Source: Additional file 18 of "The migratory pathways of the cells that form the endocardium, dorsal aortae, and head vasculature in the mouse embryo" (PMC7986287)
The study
The authors image fixed and live mouse embryos in 3D, using Tal1 and Flk1 fluorescent reporter lines, to ask where the cells that form the first blood vessels of the embryo come from.

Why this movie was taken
It is one of several manual-tracking versions of a single live recording. A homozygous Tal1-cerulean embryo, about E7.5 at the start, was held in a wire coil in rat serum and imaged by light sheet microscopy from one angle, one volume every 11 min for 9 h 43 min. Cerulean is nuclear and marks Tal1-expressing cells (blood and endothelial lineages); it is shown in a dark red-orange-white colour scale, brighter meaning more signal. Single panel. A = anterior (left), P = posterior (right), DA = dorsal aortae (forming). Green lines are paths of a few hand-tracked cells; they show total displacement, including embryo growth, so the start of a line no longer marks where the cell began in the tissue. The stage was moved during imaging to keep the region in view. The yolk sac is not labelled in the frames shown. Scale bar 70 µm.

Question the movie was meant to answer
What do individual Tal1-positive cells near the border between yolk sac and embryo do over time, and where do they end up?

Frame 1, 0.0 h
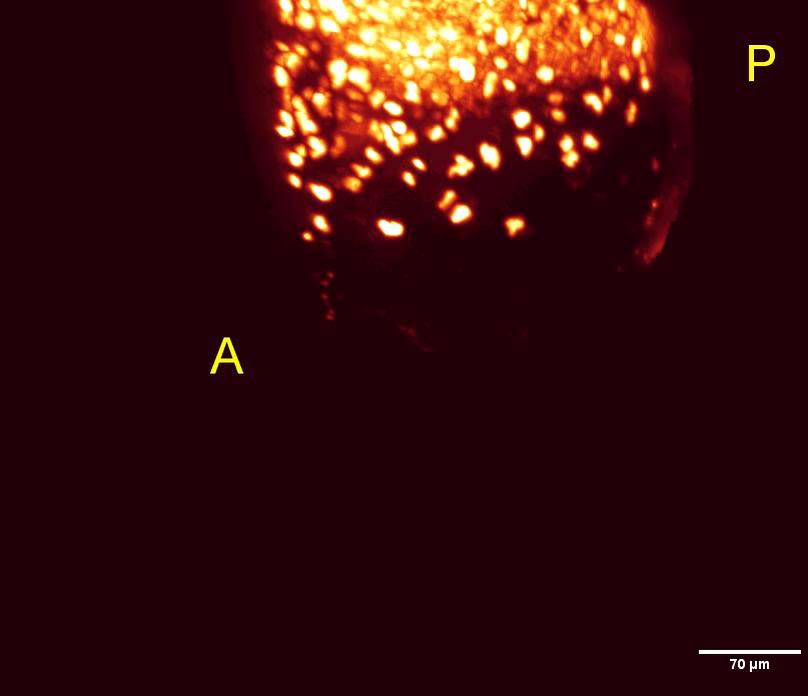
The embryo is starting to build its first vessels, and Tal1 expression is still concentrated at its yolk-sac end. At about E7.5, mesoderm that has left the primitive streak spreads around the cup-shaped embryo. In the yolk sac much of it becomes primitive blood and endothelium, while angioblasts within the embryo proper later assemble into the endocardium and dorsal aortae. Tal1, a bHLH transcription factor, helps commit mesoderm to these fates, so nuclear cerulean picks out committed cells but not their Tal1-negative precursors.

The crowded, bright nuclei at the top are probably the yolk sac's blood-forming mesoderm. Below them, separate nuclei thin out toward the embryo's distal tip, reaching farthest down along the anterior side and across the middle. They form no cord or tube yet, and no aorta is recognisable. Faint specks below the anterior cells and a dim posterior rim could be weak reporter or autofluorescence.

The scattered border cells could have migrated in from the yolk sac, or switched on Tal1 where they stand; one frame cannot separate these. Tracking individual nuclei tests whether they travel, divide or join vessels, although embryo growth will contribute to every path. No tracks are drawn yet.

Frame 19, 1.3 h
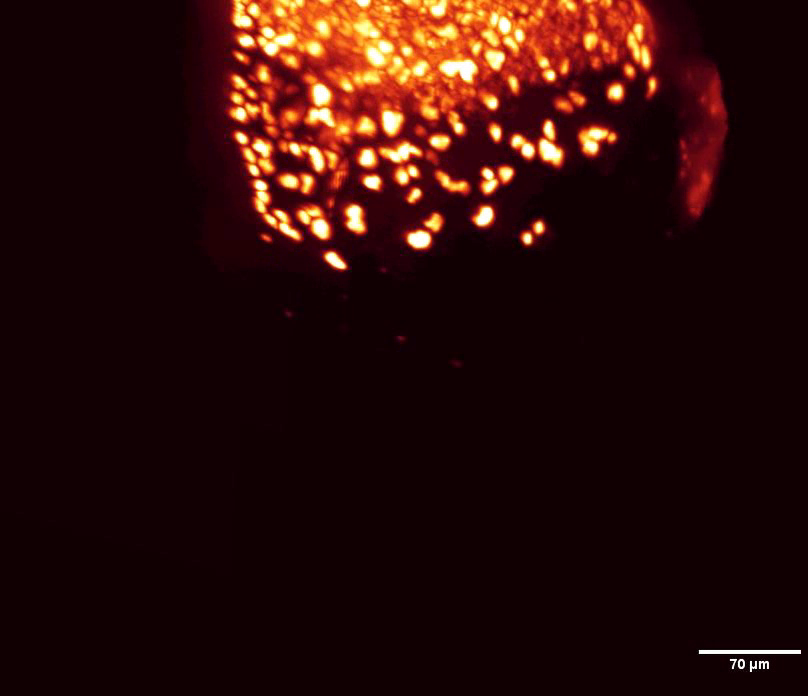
The Tal1-positive field is spreading as the embryo grows, and some border cells are also moving relative to their neighbours. The anterior margin has shifted outward and the leading anterior cell has moved distally, but much of this shared displacement could be growth, rotation or stage movement. One dimmer cell in the middle is better evidence of individual motility: it leaves its bright neighbour, their gap widening from about 13 to 35 µm, and ends beside the next cell on its anterior side. It probably crawls through the mesoderm, though movement in depth could exaggerate this.

The isolated cell nearest the posterior side becomes two smaller, round nuclei by about 1.2 h and both are still there, side by side, at 1.3 h. It has probably divided, so a committed cell can add to the population locally.

More nuclei now show along the anterior side, closely spaced at its edge, through crowding, new Tal1 expression or turning into view. No vessel is recognisable. The specks below come and go without brightening steadily, which weakens the case that they are cells switching on Tal1.

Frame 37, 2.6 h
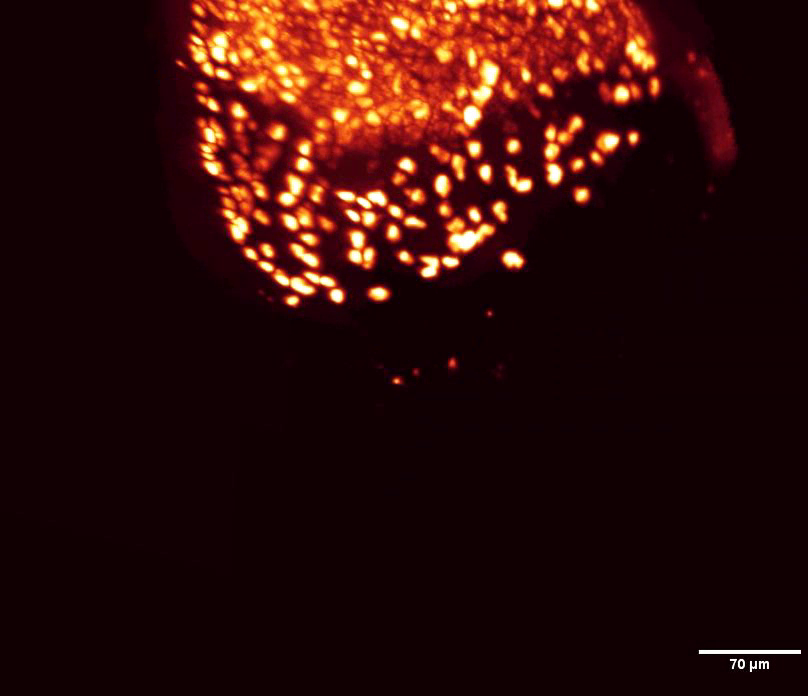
The border cells are reorganising as well as spreading, and at least one is clearly travelling on its own. Near the anterior leading cell, a neighbour that began about 24 µm behind moves distally roughly twice as far and draws level, with much of the catch-up in the last 24 minutes. Shared growth or rotation alone would not easily explain this, so it probably crawled.

The nuclei at the anterior-distal edge line up in near single file by 2.0 h and largely keep that arc. They may be angioblasts starting to join into a cord, but a curved cell sheet seen edge-on would look similar, and no lumen is visible. The field holds more, smaller nuclei, and the large central nucleus gives way to a small group after 2.2 h, consistent with division. The posterior pair stays together, as daughters might.

Some distal specks now persist and brighten, contrary to my earlier note, but remain smaller than nuclei, so debris is still possible.

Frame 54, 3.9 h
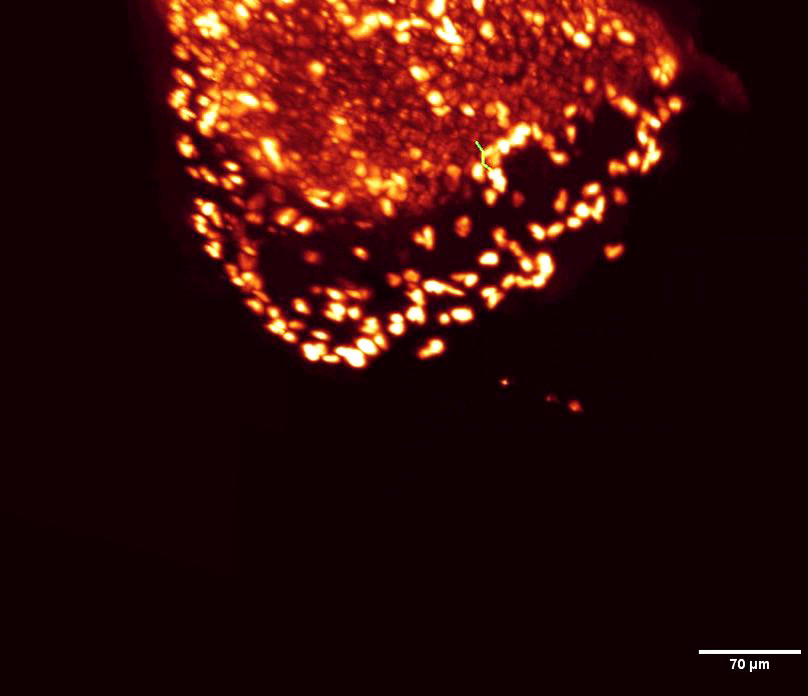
The scattered border cells are gathering into cords, the first pattern here that looks like vessel assembly. Tal1-positive nuclei now form a nearly continuous strand around the distal margin, from the anterior side to the posterior, leaving a sparser zone between them and the yolk sac. Toward the posterior, bright nuclei outline a dark patch, like a mesh opening in an early plexus. Angioblasts probably crawl together and adhere before a lumen opens; none is visible, and nuclear signal cannot show junctions.

One link proves short-lived. Below the border cluster, nuclei draw into a column reaching the distal cells, its widest break shrinking to about 5 µm by 3.7 h. In the last step it parts, leaving about 18 µm with no nucleus. The strand sharpens in the same step, so rotation bringing a sheet edge-on may contribute. The distal margin and yolk sac edge both advance roughly 40 µm, pointing to shared growth or stage movement rather than independent migration.

The first track appears at the yolk sac border, at the top of that column. Its short distal path, about 20 µm, cannot yet be separated from the shared shift. The distal specks slide independently of the tissue, which again favours debris over cells switching on Tal1.

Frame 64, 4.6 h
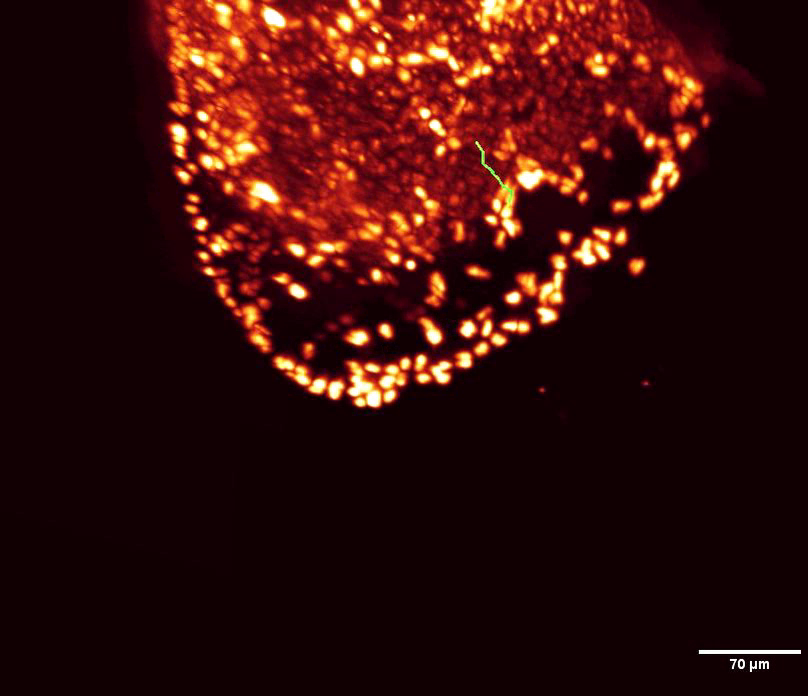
The embryo's distal Tal1-positive cells are consolidating into a cord. Its margin becomes a more even file of nuclei between 4.2 and 4.6 h, with a few nuclei left behind on the yolk sac side. An outlying pair distal to the cord joins it mainly because the cord advances about 25 µm while the pair moves only about 15 µm. Angioblasts probably adhere as neighbours meet, though nuclei at different depths could merely overlap.

In the sparse zone, a few nuclei form a short column around 4.2 h, then compact by 4.6 h. This may be a transient chain of cells crawling between yolk sac and cord. The mesh-like openings toward the posterior shift with the tissue, supporting an early plexus, but the cord's link to the strand along the posterior edge thins to a single dim nucleus by 4.6 h. No lumen can be confirmed.

The tracked cell moves about 25–30 µm distally, much like the adjoining arch of bright nuclei and the distal margin. It keeps its place in the border cluster, so growth or stage movement explains most of its path; independent migration is not evident.

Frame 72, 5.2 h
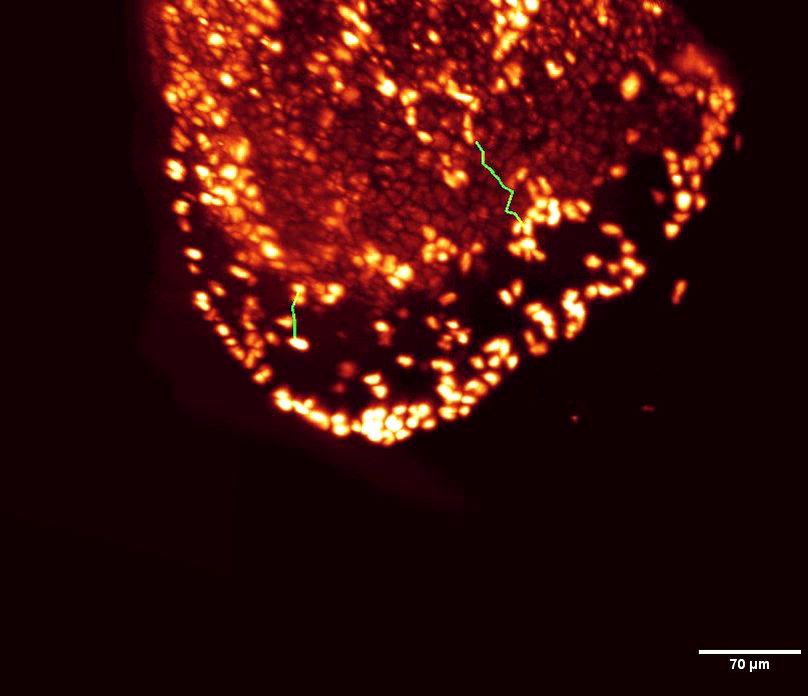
Cells in the sparse zone are now moving between the yolk sac border and the distal cord, and the cord is thickening as inner neighbours join it. The newly tracked anterior cell moves about 35 µm distally, against 25–30 µm for the yolk sac edge and distal margin. Its gap to the yolk sac widens from about 29 to 35 µm and its gap to the cord shrinks from about 54 to 44 µm, so a modest part of its path is probably its own migration. The first tracked cell still travels with its border cluster.

Beside that cluster, a nucleus seems to leave the tip, stretch at 5.0 h and line up with an isolated cell. By 5.2 h the two lie together in the gap, detached from the cluster, which suggests transient contact and crawling, although identities are uncertain between frames.

In the last step the cord parts from the strand along the posterior edge, the widest break between them growing from about 12 to 24 µm, and its freed end curls back toward the border cluster. These cords are therefore still exchanging connections. A ring of nuclei in the cord at 5.0 h does not persist, so it is not evidence of a lumen.

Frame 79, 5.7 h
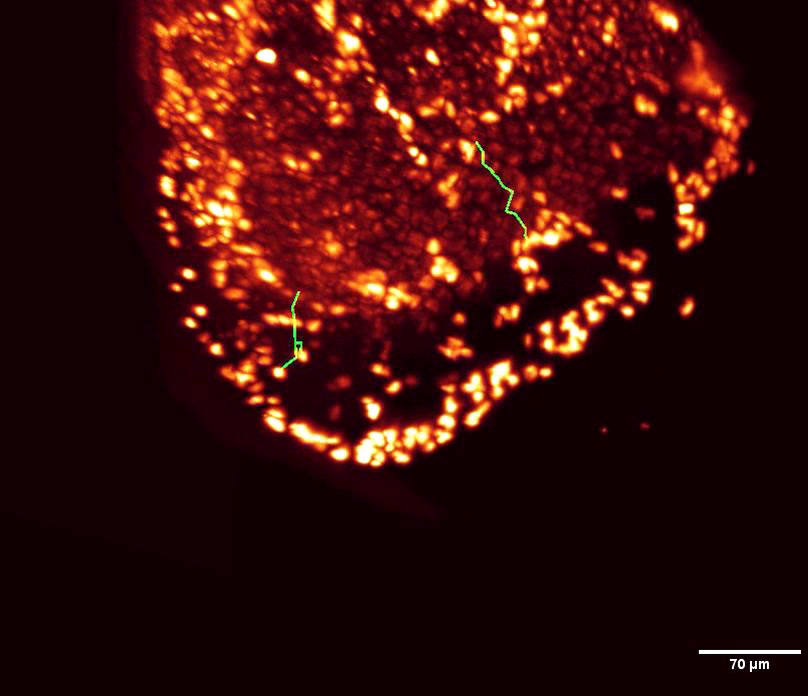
The tracked anterior cell has divided in the sparse zone, adding to the embryo's Tal1-positive population away from the yolk sac edge. Its single bright, oblong nucleus at 5.2 h is two by 5.3 h, and its track branches. The daughters start about 10 µm apart and are roughly 20 µm apart by 5.7 h. Both advance about 10 µm distally, close to the shift of the nearby cord. They part along the anterior-posterior axis: relative to surrounding tissue one gains about 8 µm anteriorly and its sister falls about 5 µm the other way.

This probably reflects post-mitotic spreading and crawling; neither is yet clearly approaching the cord. Both retain the reporter, but inherited cerulean could account for this without new Tal1 expression.

The first tracked cell moves only about 12 µm and stays with its border cluster, so its path still gives little evidence of independent migration. In the posterior half of the cord, nuclei bunch around small gaps by 5.6–5.7 h. These may be remodelling cords or early lumens; nuclei alone cannot distinguish them. The cord's curled posterior end loosens, and its outer nuclei begin to line up with others leaving the border cluster.

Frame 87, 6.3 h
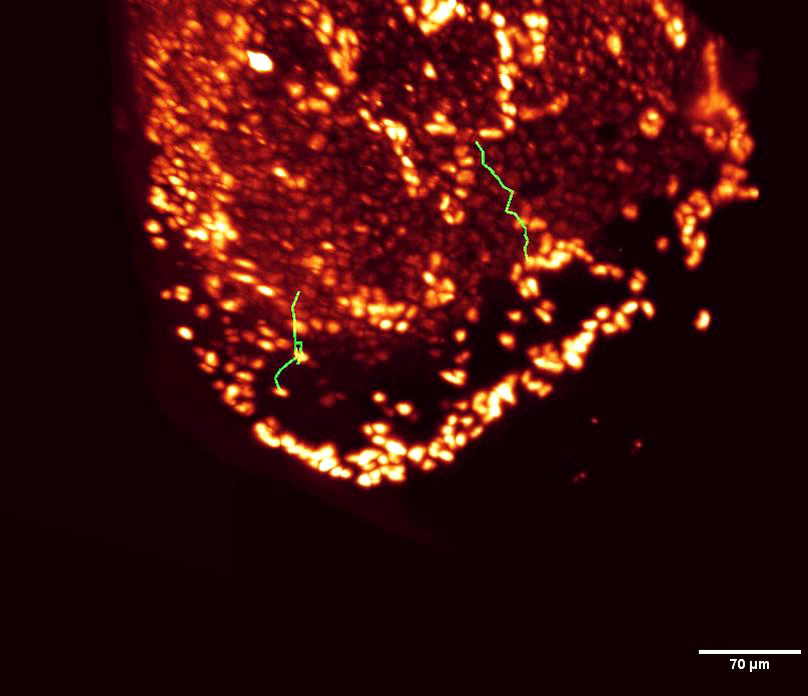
The cord along the embryo's distal margin is being remodelled into a more even strand. Its clumped posterior stretch flattens into a narrower file by 5.9 h, and the gap-like bunches seen at 5.7 h disappear. A ring of nuclei at the distal tip also loosens after 6.0 h, so these gaps were probably shifting packing, not stable lumens. Nuclei just inside the tip become continuous with the cord by 6.1 h, probably as angioblasts make contact.

A new link forms toward the posterior. Nuclei leaving the border cluster line up with the outer ones from the cord's posterior end into an oblique strand, closing most of the mesh opening on that side by 6.2 h; its widest break is now under 10 µm.

The two tracked anterior daughters are now about 27 µm apart. The leading one moves about 14 µm distally, roughly matching the cord, while its sister barely moves as the yolk sac border advances toward it. Shared displacement can therefore explain much of the leader's path, whereas the sister is the one lagging behind the tissue. The first tracked cell still moves with its cluster, about 15 µm.

Within the yolk sac, bright nuclei form clearer files around fields of dimmer nuclei. They may be endothelium outlining a plexus around blood cells, but Tal1 marks both lineages.

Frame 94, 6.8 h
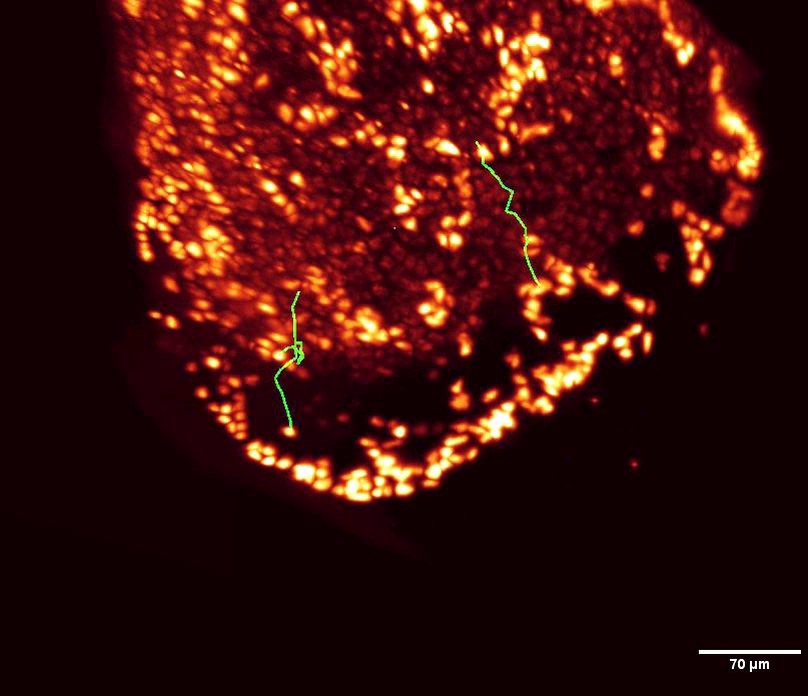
The leading tracked daughter is now migrating toward the cord on its own, beyond what shared tissue movement explains. It travels about 27 µm distally while the nearby cord advances roughly 10 µm, so its gap to the cord shrinks from about 33 to 23 µm. Its sister goes the other way, moving anteriorly about 13 µm, mostly in the last step, and now lies at the advancing yolk sac border. The pair is about 54 µm apart, so daughters of one division are heading for different places, probably by crawling and responding to different neighbours.

Toward the posterior, scattered cells in the gap approach the cord, and the tracked border cluster extends a short column of nuclei toward it. The oblique strand firms up on the far side, so nuclei now outline most of a triangular opening. The first tracked cell moves about 18 µm, still with that cluster.

The yolk sac files break into clumps by 6.8 h, which weakens the plexus reading in my last note. An isolated posterior nucleus fades in the last step without rounding up or breaking apart, so it has more likely slipped past the limit of the imaged volume than died.

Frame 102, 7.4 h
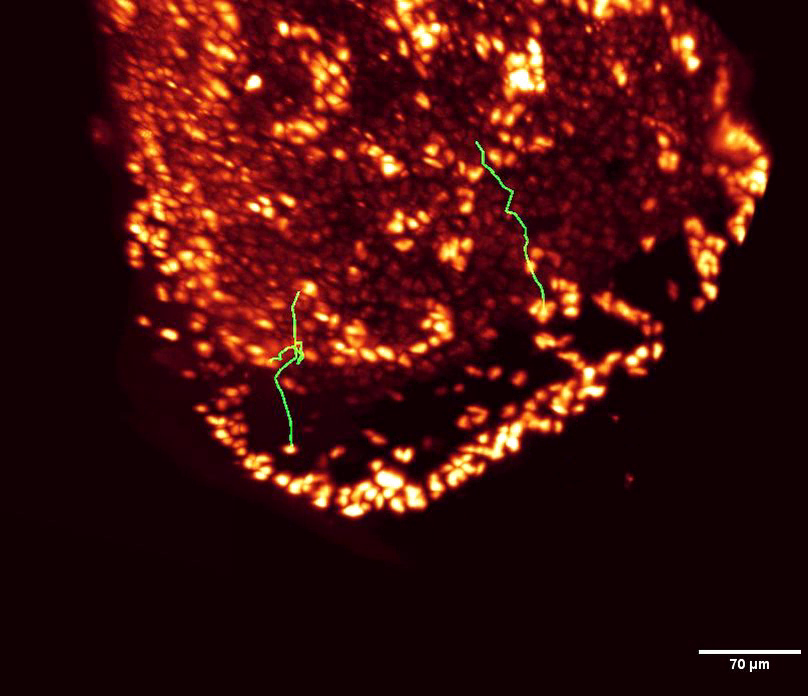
A strand of Tal1-positive cells now bridges the gap between the posterior border cluster and the distal cord, rebuilding the mesh. The column below the first tracked cell reaches toward the cord at 7.0–7.1 h and its nuclei look continuous with the cord by 7.2 h. As this side closes, the loop opens elsewhere: by 7.2 h the cluster loses contact with the oblique strand leading posteriorly. Angioblasts are probably exchanging neighbours by crawling and adhering, although overlap in depth could mimic contact.

The first tracked cell moves about 15 µm distally but stays with the cluster as the bridge cells pull ahead, so it is not among those joining the cord. The leading anterior daughter moves about 12 µm, much like the adjacent cord, so its independent approach has paused; its sister remains at the yolk sac border.

Yolk sac clumps near that border merge into a smooth arc around dimmer nuclei, partly reviving the plexus reading I had weakened at 6.8 h.

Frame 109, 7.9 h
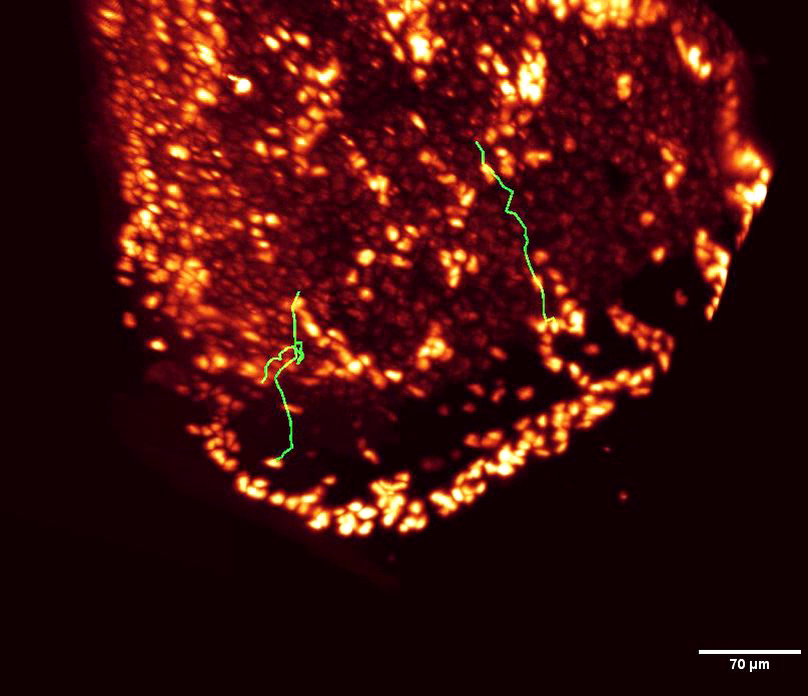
The bridge between the border cluster and the distal cord has firmed up, so the posterior mesh now has a clearer loop. The bridging nuclei form a curved file running into the cord, with the oblique posterior strand closing the far side; only the gap between that strand and the cluster stays open. Angioblasts are probably holding contacts while the opening widens, though its dark centre could be avascular tissue rather than a lumen.

The first tracked cell moves about 12 µm with its cluster, at the base of the bridge. The leading anterior daughter turns anteriorly as it advances, travelling about 16 µm, but the cord moves distally by a similar amount and nearby tissue also shifts anteriorly. It has not closed its gap to the cord, so it has still not joined. Its sister advances with the yolk sac border.

The yolk sac arc breaks up: its anterior part straightens into an oblique file and its posterior end bunches separately. That arc was therefore not a settled vessel outline.

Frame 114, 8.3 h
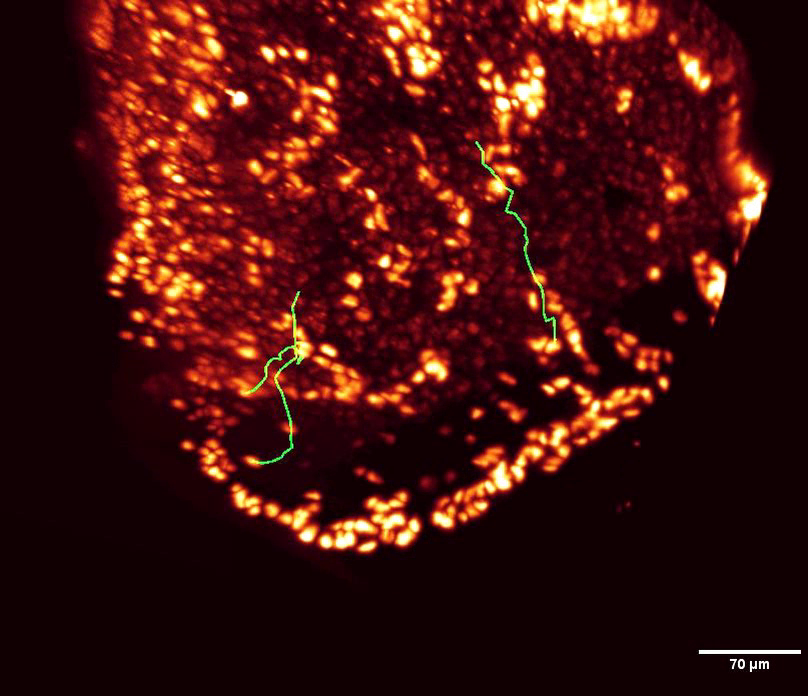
The posterior mesh is remodelling again: the bridge between the border cluster and the cord loses continuity as its nuclei gather at the cord. In the last step a gap of roughly 18 µm separates the cluster from the bridge's distal nuclei, which now lie close against the cord. A short file along the cluster's posterior side extends toward the cord as a possible replacement. The bridge therefore looks less like a fixed vessel branch than a passing file of angioblasts crawling off the border, with the gap opening behind the last of them. Other cells hand-tracked in this recording do run along it from the border to the cord. Still, a cell leaving the imaged depth could also break the file.

The first tracked cell moves about 14 µm distally and stays with the cluster, not with the nuclei joining the cord. The leading anterior daughter turns almost wholly anteriorly, travelling about 12 µm toward the cord's anterior arm. It remains roughly 25 µm from it, so it has still not joined, and shared anterior drift may contribute. Its sister moves a similar distance with the yolk sac border.

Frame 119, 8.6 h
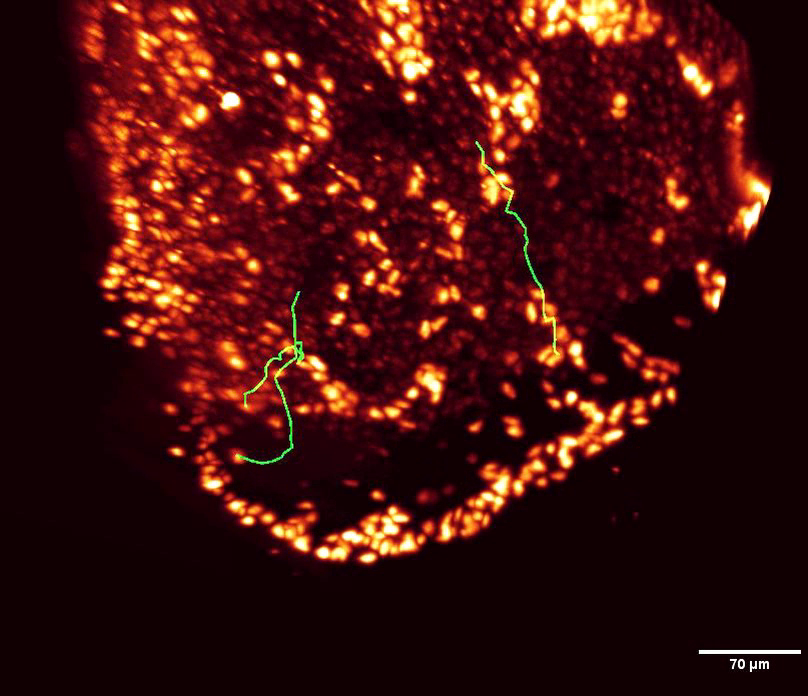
The cord along the embryo's distal margin is becoming more continuous while cells inside it keep approaching. Near the distal tip, a break about 11 µm wide narrows to a few micrometres, mostly by 8.5 h, as the adjoining posterior nuclei spread into a longer, thinner file. Angioblasts there probably rearrange and regain contact, though membranes are unlabelled. Just inside the tip, a pair of nuclei separates from about 10 to 20 µm, mainly in the last step, one advancing with the cord while the other lags.

The leading anterior daughter moves another 10 µm anteriorly and narrows its gap to the cord's anterior arm from about 25 to 20 µm. That favours some independent migration, but it has not joined. Its sister moves about 9 µm distally, like the cord, and remains at the yolk sac border.

The first tracked cell moves about 7 µm with its cluster. The possible replacement file has not formed a continuous bridge, so the mesh remains open there.

